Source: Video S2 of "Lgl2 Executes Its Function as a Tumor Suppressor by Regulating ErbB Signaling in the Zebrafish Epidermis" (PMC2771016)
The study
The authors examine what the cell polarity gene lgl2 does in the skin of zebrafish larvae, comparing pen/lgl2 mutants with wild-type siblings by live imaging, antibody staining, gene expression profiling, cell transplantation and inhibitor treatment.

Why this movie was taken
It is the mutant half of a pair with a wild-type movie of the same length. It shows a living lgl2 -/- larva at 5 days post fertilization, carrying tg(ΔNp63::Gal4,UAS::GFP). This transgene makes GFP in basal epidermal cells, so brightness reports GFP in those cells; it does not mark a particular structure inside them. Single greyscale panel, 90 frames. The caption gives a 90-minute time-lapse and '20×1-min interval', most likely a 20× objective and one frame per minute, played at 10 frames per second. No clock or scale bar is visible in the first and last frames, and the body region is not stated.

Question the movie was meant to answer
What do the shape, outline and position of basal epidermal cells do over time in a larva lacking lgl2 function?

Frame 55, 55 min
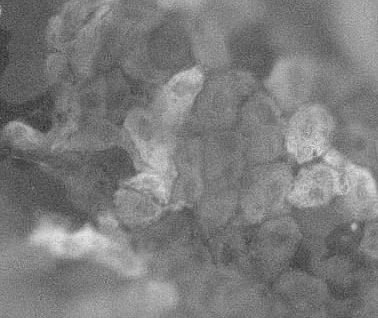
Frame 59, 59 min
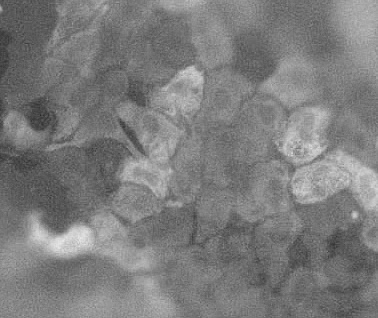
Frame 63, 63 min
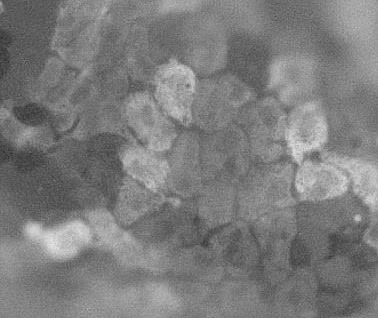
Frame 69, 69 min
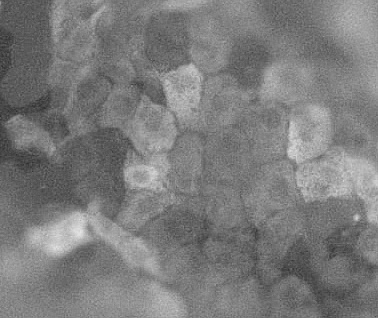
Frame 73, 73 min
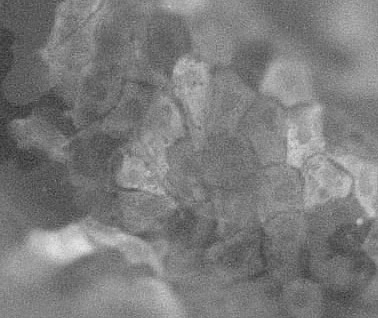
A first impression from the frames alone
A lens-shaped break pinned at both ends opens and reseals twice. The frames show a slit by 56 min that widens to a lens darker than nearby GFP-poor cells, while the neighbour becomes a thin strip. It narrows to a line by 63 min, shows again at 65-66 min and is indistinct by 69 min. It is established that junctional belts can fail in the middle while vertices hold. I infer that the vertices or deeper contacts survive in the mutant and guide resealing, so the border gives way but is not lost. Such repeated opening would also be a possible leak path beneath the periderm.

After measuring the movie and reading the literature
Skin cells briefly part along one border
In one zebrafish larva lacking the polarity gene lgl2, a narrow dark gap opened once along one border between two skin cells, shrank without fully closing, lengthened slightly and then merged into a notch as the neighbouring cell pulled its tip away, which fits weakly attached, moving cells better than a border that is held at its ends and repairs itself.

Untested first: no membrane marker, z-stack, dye or laser cut exists here, so why this border opens, and whether it depends on lgl2, cannot be tested. The evidence is one slit in one larva.

The skin without lgl2 is a sheet of basal cells that crawl, stretch and lose membrane E-cadherin. The question was whether one border breaks in the middle, stays held at its ends, and reseals twice.

The slit is there. None is seen at frames 52-54. From 56 a dark line appears between the middle bright cell and its left neighbour, widens to a lens 46 by 7.4 px at 59 and shrinks to 32 px of area by 64. At its peak it reads 77-80 grey levels against 95 for the GFP-poor area, though at 56 and 62-65 it is no darker than that area. Filter noise is about 15 levels and drift at most 0.5 px. Focus is a partial concern: bright haze covers the border until 55, and local sharpness rises and eases with the slit, while whole-field sharpness hardly changes.

Two parts of the description fail. It does not reseal and reopen: at 62-64 the middle is still about 30 levels deep, and it then lengthens for two frames, to 43% of its peak area. It is pinned for only about three frames, 58-60. At 56-57 its upper end opens into a cleft, and by 67-70 the neighbour's thin tip has withdrawn. A second slit shows at the far end of the same neighbour. This suggests a neighbour being drawn out and pulling back, not vertices guiding repair.

Controls are mixed. The thin-gap detector finds 17 of 90 frames here and 0 of 81 in wild-type S1, where it recovers 95 of 105 pasted slits of 30% depth. But it fires in 28 of 80 frames of wild-type S3 and 32 of 80 of mutant S4, so that pair shows no genotype difference. S4 cells separate and touch again by eye, but no reopening lens was found: 0 of 3 movies.

I commit to transient separation of motile, weakly attached cells, at about 0.6. A tilted groove or unlabelled process remains possible. A leak is untested; in hai1a mutants with a comparable defect, dye found no global barrier failure.

The passages read mention no gaps, yet Fig. 2F at 40' appears to show this moment. Its panels imply about 40 s per frame, against 1 min in the caption. What is left as new is one event's time course within behaviour the paper already describes.

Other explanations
1. Tilt, overlap or focal-plane change exposing an existing groove between cells at different heights (about 0.2). For: bright haze covers the border before 55, and local sharpness rises 4.2 to 5.8 as the slit appears and eases to 5.1-5.4 as it shrinks. Against: whole-field sharpness hardly changes at 56-66, while slit area goes from 84 to 261 to 32 px. Not excluded without a z-stack.
2. An unlabelled thin cell or process in the slit (GFP-negative basal cell, immune cell, neurite, or pigment-cell process) (about 0.12). For: expression is variegated, and a cytoplasmic reporter cannot exclude it. Against: no process is seen entering, and the slit is darker than the GFP-poor area at its peak; but a pigmented process would also be dark.
3. Camera, codec or splicing artefact (below 0.03). Against: about ten successive frames, drift at most 0.5 px, and Fig. 2F at 40' shows dark patches at the same place.
4. First reader's version: mid-border rupture with vertices held, guiding two resealings (about 0.05). Against: open upper end at 56-57, no full closure at 62-64, loss of the lower end at 67-70.

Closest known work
Nearest, opened: PMC2771016 (source). Same larva, motile basal cells, E-cadherin lost from the membrane. What is left as new is only the time course of one transient slit at one border, which the text read does not describe although Fig. 2F at 40' appears to contain it.
PMC8291973 (opened by keyword): zebrafish hai1a mutants lose membrane E-cadherin and beta-catenin and have mesenchymal keratinocytes, while dye assays show no global barrier defect; similar weakened, motile epidermis and a caution against the leak claim; differs in gene and stage, no repeated border gap in the passages read.
PMC10446194 (opened by keyword): lgl2 morphants shift Matriptase basally in periderm, and epidermal aggregates arise with polarity loss plus hypotonic stress; same gene and tissue; no transient slit in the passages read.
PMC4660216 (abstract opening only): ephrin-B loosens adherens and tight junctions between epidermal cells during wound repair; a similar idea in another setting.
PMC6975926 (abstract opening only): E-cadherin and aPKC polarity in zebrafish bilayered epidermis; background.
Searches on rupture, tricellular vertices and gaps returned no match for a reopening lens in zebrafish basal epidermis.

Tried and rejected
A Hessian ridge count gave about 1 object per mutant frame and 0 in S1, but was not validated with pasted slits, so I used the top-hat detector with pasted slits. That detector fires as often in wild-type S3 as in mutant S4, so it is not a genotype test there. S1 has fewer labelled neighbours, and 0/105 slits of 20% depth were recovered, so its zero is supportive but not decisive. The other three tracks in this movie (frames 17-18, 20-22, 59-60) were too short to test for reopening. Slit axes in a check were placed by eye; after 66 the axis may follow the notch rather than the slit. Matching Fig. 2F to frames is by eye because figure pixels were not available to scripts. Physical size was not calculated because the scale-bar length was not found in the text read.

